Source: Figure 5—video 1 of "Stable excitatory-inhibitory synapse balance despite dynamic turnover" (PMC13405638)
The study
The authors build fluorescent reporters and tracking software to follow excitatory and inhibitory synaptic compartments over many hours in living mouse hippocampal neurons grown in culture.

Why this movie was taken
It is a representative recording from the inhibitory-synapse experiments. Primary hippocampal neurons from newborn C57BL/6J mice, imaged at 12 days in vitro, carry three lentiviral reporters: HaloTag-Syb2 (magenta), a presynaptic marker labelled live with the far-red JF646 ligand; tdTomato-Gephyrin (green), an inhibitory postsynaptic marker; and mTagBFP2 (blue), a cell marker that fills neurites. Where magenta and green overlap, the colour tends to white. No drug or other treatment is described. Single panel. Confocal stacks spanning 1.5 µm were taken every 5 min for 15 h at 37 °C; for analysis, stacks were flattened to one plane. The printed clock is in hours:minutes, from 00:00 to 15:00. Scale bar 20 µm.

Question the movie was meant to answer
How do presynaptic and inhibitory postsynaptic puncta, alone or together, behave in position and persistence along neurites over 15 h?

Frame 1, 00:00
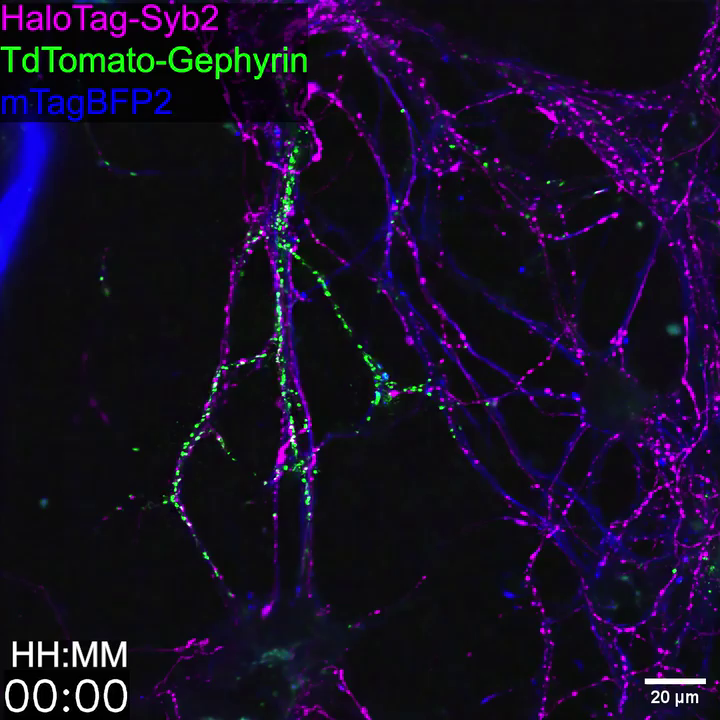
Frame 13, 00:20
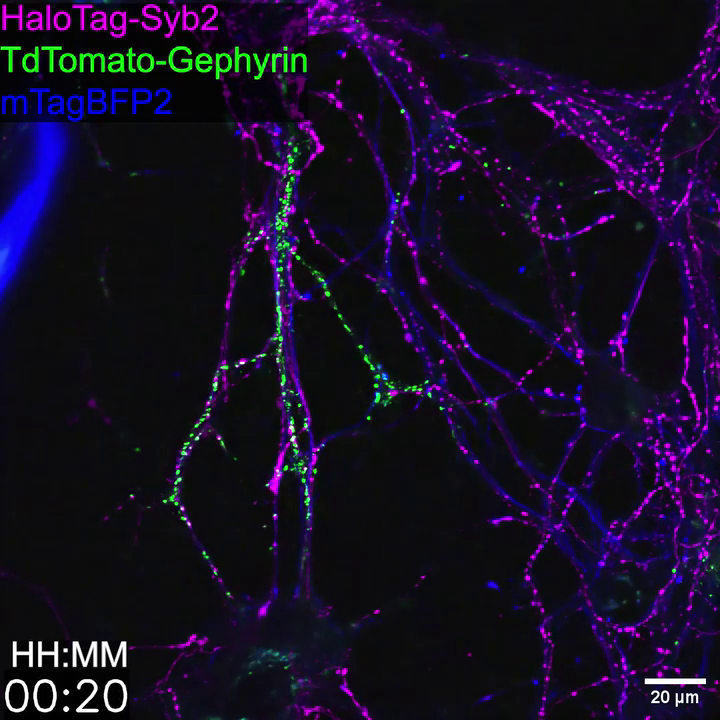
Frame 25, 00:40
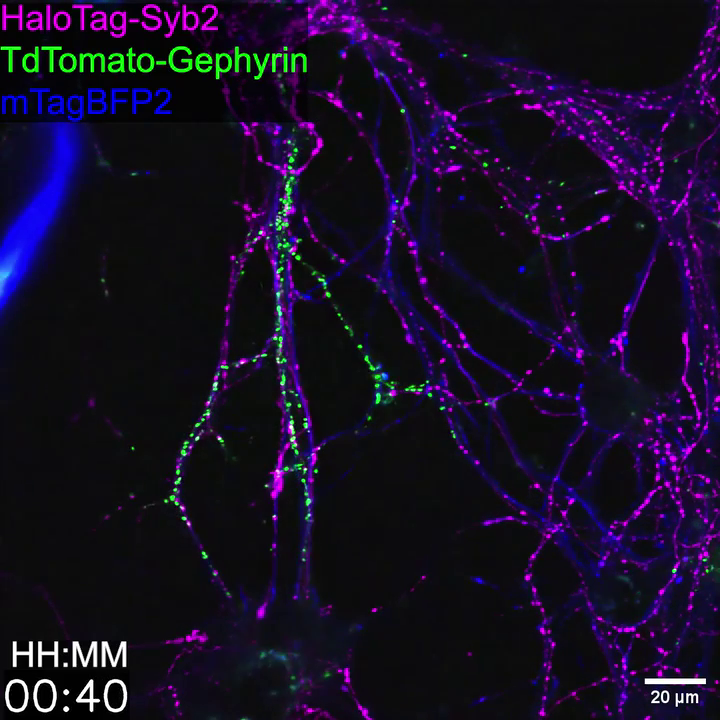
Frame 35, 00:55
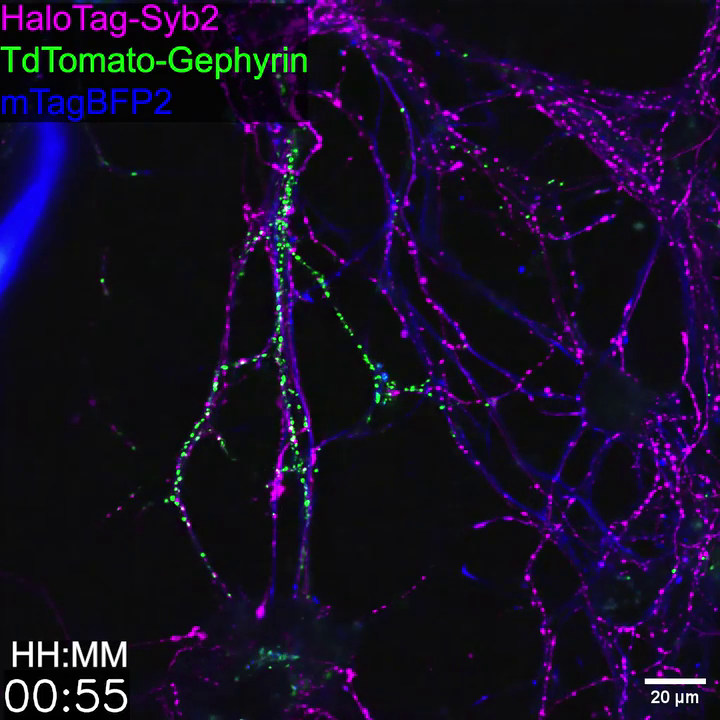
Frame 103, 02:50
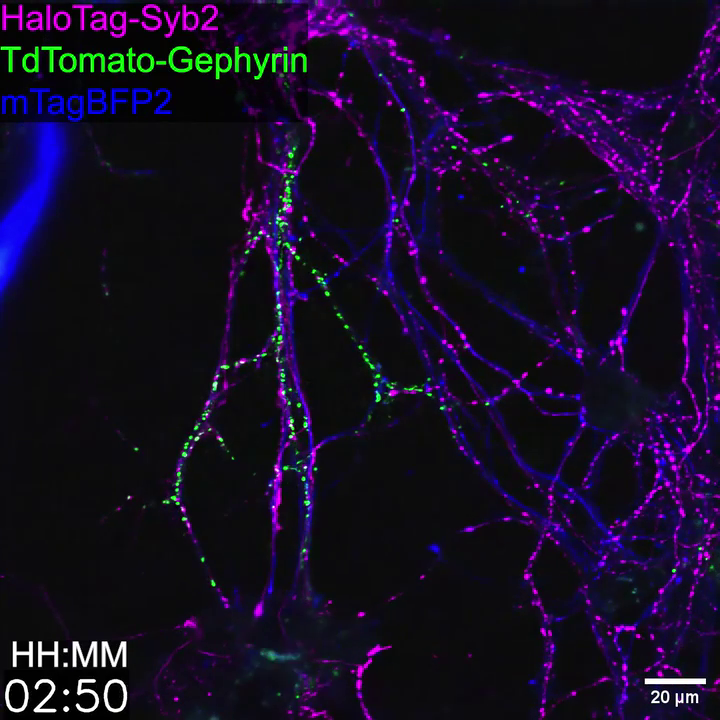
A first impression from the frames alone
Two gephyrin scaffolds converge and become one brighter punctum beside Syb2. Frames and notes: two gephyrin puncta about 5 µm apart at 00:00 draw together and form one brighter spot by about 04:30, with Syb2 beside it. Established: inhibitory boutons merge and split in other hippocampal cultures (PMC13225912). Inference: whole postsynaptic scaffolds may slide and fuse over hours, which would register in tracking as the loss of a synapse. The neurite is faint and near the edge of focus.

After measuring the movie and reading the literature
Two inhibitory synapse spots slide together
On one thin nerve branch, two spots of an inhibitory-synapse scaffold 4.7 µm apart slid together over about 4.5 hours, often still looked like two spots until about 8 hours, and then looked like one; whether they truly fused is unknown.

What is untested comes first. Fusion cannot be shown from a flattened, compressed video without receptor labelling. The available proxy, conserved total gephyrin, did not hold: in unsaturated frames the sum was 1.21 times the pre-contact level just after contact, 0.55 at 5.9-8.2 h and 0.77 once a single spot was seen. Focus flicker could cause such swings, and so could loss of one scaffold.

What is seen is one event. On a thin, dim neurite at the far left, two gephyrin puncta 4.7 µm apart draw together at 0.69 µm/h (R2 0.91) over 4.5 h. The upper one travels 2.7 µm; the lower ends 0.15 µm from its start. An upstream Syb2/BFP punctum does not move, so this is local sliding, not stage drift or shortening of the whole branch. During the approach the two brighten and dim together (rho 0.54), which argues against one leaving focus as the other enters.

The first reader's time of merger is too early. After contact, two lobes are still fitted in 14 of 37 frames between 4:35 and 8:15, and in 0 of 23 between 8:20 and 10:15, when the spot is as small as a single punctum. 'Brighter' holds for the peak at contact, not as a lasting gain.

Presynaptic marker is at both puncta. Their red/green ratios (0.44-1.10) lie above the floor for gephyrin puncta in this movie (0.09-0.15), so bleed-through alone is unlikely. Red signal gathers from 1.99 to 0.88 µm spread by hour 4, widens again in hours 5-6, then tightens. The cause is not known.

The event is rare and not shown to be directed. Among 582 jointly tracked nearby pairs here, 2 approached this way and 2 separated; in the endogenous-gephyrin movie 2 of 1467 approached and 5 separated. A looser detector favoured mergers, but none of ten candidates viewed was clear and bleaching biases it. No clean repeat was found.

The source paper, in the text searched and six figures or supplements viewed, reports turnover but no mergers. Its tracker has no merge step, so a merger would end a track. The nearest paper opened, PMC13225912, reports merging presynaptic boutons within an hour; what remains is one slow postsynaptic example. Dobie and Craig 2011 could not be opened.

Convergence is well supported; fusion is open.

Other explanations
1. Two scaffolds adjacent, never fused (about 0.3): 14 of 37 frames at 4:35-8:15 show two lobes; 0 of 23 later.
2. Contact, then one scaffold shrinks or leaves focus (about 0.2): supported by the signal fall after 5.9 h; partly countered because field-normalised signal at 8.3-10.2 h is 1.13 of pre-contact (p=0.24). Does not explain the approach.
3. Overlap only in projection (about 0.1): neurite dim and near the edge of focus; against it, fixed landmark and correlated brightness.
4. Drift, codec or display artefact (below 0.03): landmark fixed, motion smooth.
5. Mobile organelle or debris instead of synapses (about 0.1, overlapping the others): Figure 4 shows the reporter colocalising with GABARα1 in other cells, but these puncta carry no receptor label.
6. Chance wandering (not exclusive): approach and separation are equally rare (2 vs 2 of 582 pairs), so no attraction is shown.

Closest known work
PMC13225912 (opened), nearest: in cultured DIV11 mouse hippocampal neurons, presynaptic GAD65-GFP boutons split and merge within 1 h; Halo-gephyrin puncta are tracked, 90-95% moving less than 2 µm. Same: merging at inhibitory synapses in such cultures. Left as new: one postsynaptic pair moving 2.7 µm over 4.5 h and becoming one visible spot. PMC13405638 (source, opened): turnover, no merging found. Dobie and Craig 2011 (PMC6622636, not available): title only, coordinated pre- and postsynaptic mobility; it may already describe gephyrin merging. Other search hits were seen as titles and openings only.

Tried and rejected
Two other left-side branches were viewed and do not fit. Drift rejected by the fixed landmark. Reciprocal fading during the approach rejected: brightness correlates positively. Red bleed-through as the whole explanation rejected. Conservation of summed gephyrin tested again without saturated frames and not upheld. A general excess of mergers rejected: approach and separation balance, and viewed candidates were ambiguous. Control-neurite brightness did not track the local flicker (0.02). Scripts that failed: a check gave no output; part of a check crashed and was rerun in a check.

